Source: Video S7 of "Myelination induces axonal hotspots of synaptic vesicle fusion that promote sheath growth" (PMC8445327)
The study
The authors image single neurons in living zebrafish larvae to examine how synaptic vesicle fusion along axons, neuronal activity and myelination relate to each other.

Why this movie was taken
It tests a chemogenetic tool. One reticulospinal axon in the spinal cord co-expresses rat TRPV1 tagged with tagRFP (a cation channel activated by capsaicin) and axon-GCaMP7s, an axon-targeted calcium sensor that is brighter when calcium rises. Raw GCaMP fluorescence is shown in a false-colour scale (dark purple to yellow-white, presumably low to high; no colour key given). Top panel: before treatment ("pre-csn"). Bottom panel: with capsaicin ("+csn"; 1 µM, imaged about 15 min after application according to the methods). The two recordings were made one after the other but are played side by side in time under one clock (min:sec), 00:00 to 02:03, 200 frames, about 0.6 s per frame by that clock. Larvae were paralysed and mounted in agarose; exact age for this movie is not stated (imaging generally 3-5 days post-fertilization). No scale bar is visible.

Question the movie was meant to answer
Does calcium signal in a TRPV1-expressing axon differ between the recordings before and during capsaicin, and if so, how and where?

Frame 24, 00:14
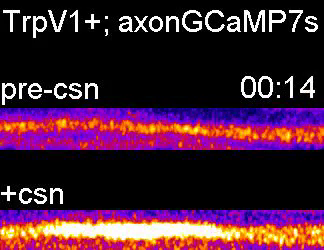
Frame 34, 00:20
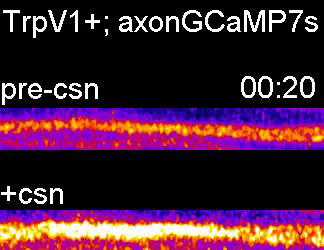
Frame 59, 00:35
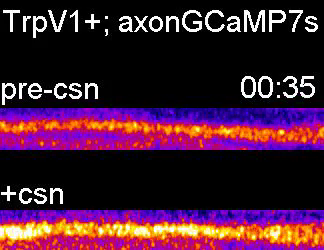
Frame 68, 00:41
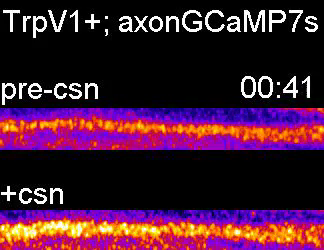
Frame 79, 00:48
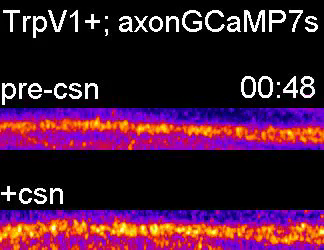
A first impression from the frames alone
Surges from different origins stall near the same place, where the axon outline also changes. Frames: the middle surge at 00:13-00:14 has a sharp, stationary edge near 70% of the stretch while its other side keeps advancing. The high zone again ends near there at 00:20, 00:34, 01:28-01:29, 01:49 and 01:51, although the later surges start at the opposite end. The border is not absolute: the flank saturates at 00:31, and the edge is further out or graded at 00:17 and 01:31-01:34. In the untreated recording the axon profile goes from narrow and bright to broader and dimmer at about the same place, sometimes with a dim gap (00:34, 00:59, 01:31). Inference: this may be a structural compartment border, such as a sheath end, a node, a branch point, a calibre change or a change in channel, ER or mitochondrial density. The main rival is optical: the axon may leave the focal plane there, so an equal calcium rise stays below clipping. The flank surge shows that it can saturate, but does not rule out weaker collection there.

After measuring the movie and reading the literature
Calcium surges' shared stopping point is mostly clipping
The bright part of two of four calcium surges ends near the same spot on one axon, mainly because the image is clipped and the axon looks dimmer beyond it; both surges that could be timed carry on past that spot, weaker and in one case after a brief delay.

The decisive test, unclipped calcium divided by a volume marker, cannot be run on this movie, and one of two timed surges shows a brief delay near the proposed border. With that said first, the border as a stopping point does not hold up.

In a capsaicin-treated axon carrying TRPV1, calcium rises in surges that start at different places. The first reader saw the saturated zone repeatedly end about seven-tenths along, where the axon outline changes. This is partly real: the clipped zone ends at a median of 0.68 in the middle surge and 0.67 in the main left surge, but at 0.58 and 0.85 in the other two epochs, so in 2 of 4. The resting axon is dimmer and broader there, before and after capsaicin.

What ends is mainly the saturation. Measured over each position's own baseline, 2 of 2 timed surges reach the far end of the field. When I replaced the signal beyond the border with quiet frames, the same test found no arrival, so it would detect a halt.

Clipping alone draws the edge. Quiet frames multiplied by a uniform 1.9-fold gain and clipped end at pixel 221-224; a smooth gradient ends at 223; both averaged surges end at 223. A true step would also end near there, but a large one predicts 1.75 falling to 1.39 of baseline, and the data read 1.64 to 1.64 and 1.70 to 1.62.

Several measurements point the other way. The left surge arrives together from pixel 210 to 240, then takes about 3.3 frames (2 s) to reach 270, at every threshold; the middle surge's delay lies further out, 255 to 300. A small step fits the left surge better than none, but not the middle or late ones. dF/F beyond the border is lower in 6 of 6 windows, by at least 0.03-0.17. A partial filter therefore remains possible.

Optics alone is not the whole account: the same flank pixels clip far more in the flank surge, so surges differ in strength along the axon unless focus changed. I infer weakening away from a local source, as seen for calcium spreading from nodes in mouse nerve. Calibre and focus cannot be separated, and tissue shifts in the main left surge.

There is one axon. The other movie opened shows vesicle fusion, not calcium. The paper reports only the overall rise, with one averaged trace and clipped example frames in Figure S3; its conclusion is unaffected.

Verdict: a clustered display edge, mainly from clipping on a dimmer stretch; no fixed barrier is supported.

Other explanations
1. Structural border that halts surges: about 4%. For: edges at 0.67-0.68 in 2 of 4 epochs, where the outline changes. Against: 0 of 2 timed surges halt; edges at 0.58 and 0.85 in the other two; large step excluded.

2. Partial filter (wider calibre, sheath end, different clearance) that weakens and briefly delays surges: about 15%. For: about 2 s delay at 0.74-0.83 and a better small-step fit in the main left surge; negative dF/F difference in 6 of 6 windows. Against: the middle surge shows no delay at that place and fits best without a step; distance, clipping and tissue shift are not excluded.

3. Pure focus loss with identical calcium in every surge: about 3%. For: dimmer, broader profile before treatment. Against: pixels at x 230-270 clip at 64-88% in the flank surge against 10-48% in the middle and main left surges, so surges differ in strength at the same place, unless focus changed between them. Focus or calibre still probably sets the baseline dimming; they cannot be separated here.

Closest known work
Nearest: PMC5516017 (opened, passages), mouse peripheral nerve; calcium starts at nodes and spreads into internodes with falling amplitude and rising latency. Same: local origin, graded loss and delay. Differs: spike trains, mammal, identified nodes, synthetic dye. What would be left as new is only the unproven partial filter in one zebrafish axon.
PMC8445327 (opened): same movie; reports the overall calcium rise, not where surges end.
PMC12440785 (opened, passages): cortical axons; calcium largely restricted to nodal regions. Differs: single spikes, millisecond scale, no capsaicin.
PMC12021414 (search listing only): TRPV1/capsaicin in zebrafish Purkinje cells; tool only.
Searches 17-19, 22-24, 28, 29 returned no paper on capsaicin-driven calcium fronts stopping in a zebrafish axon; they cover open titles and abstracts only.

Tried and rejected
- Rows beside the axon as an unclipped calcium proxy: upper and lower shoulders disagree in the main left surge, apparently because tissue shifts, so dropped.
- Half-maximum arrival times on clipped traces: biased, replaced by fixed 20-35% dF/F thresholds.
- Timing of the flank and late left surges: they start on an already raised, clipped background, so not timed.
- Repeated or spliced frames: none (minimum frame difference 16.5).
- Matching the movie to Fig. S3B for a micron scale: failed, so no physical speeds given.
- First script failed on an import.

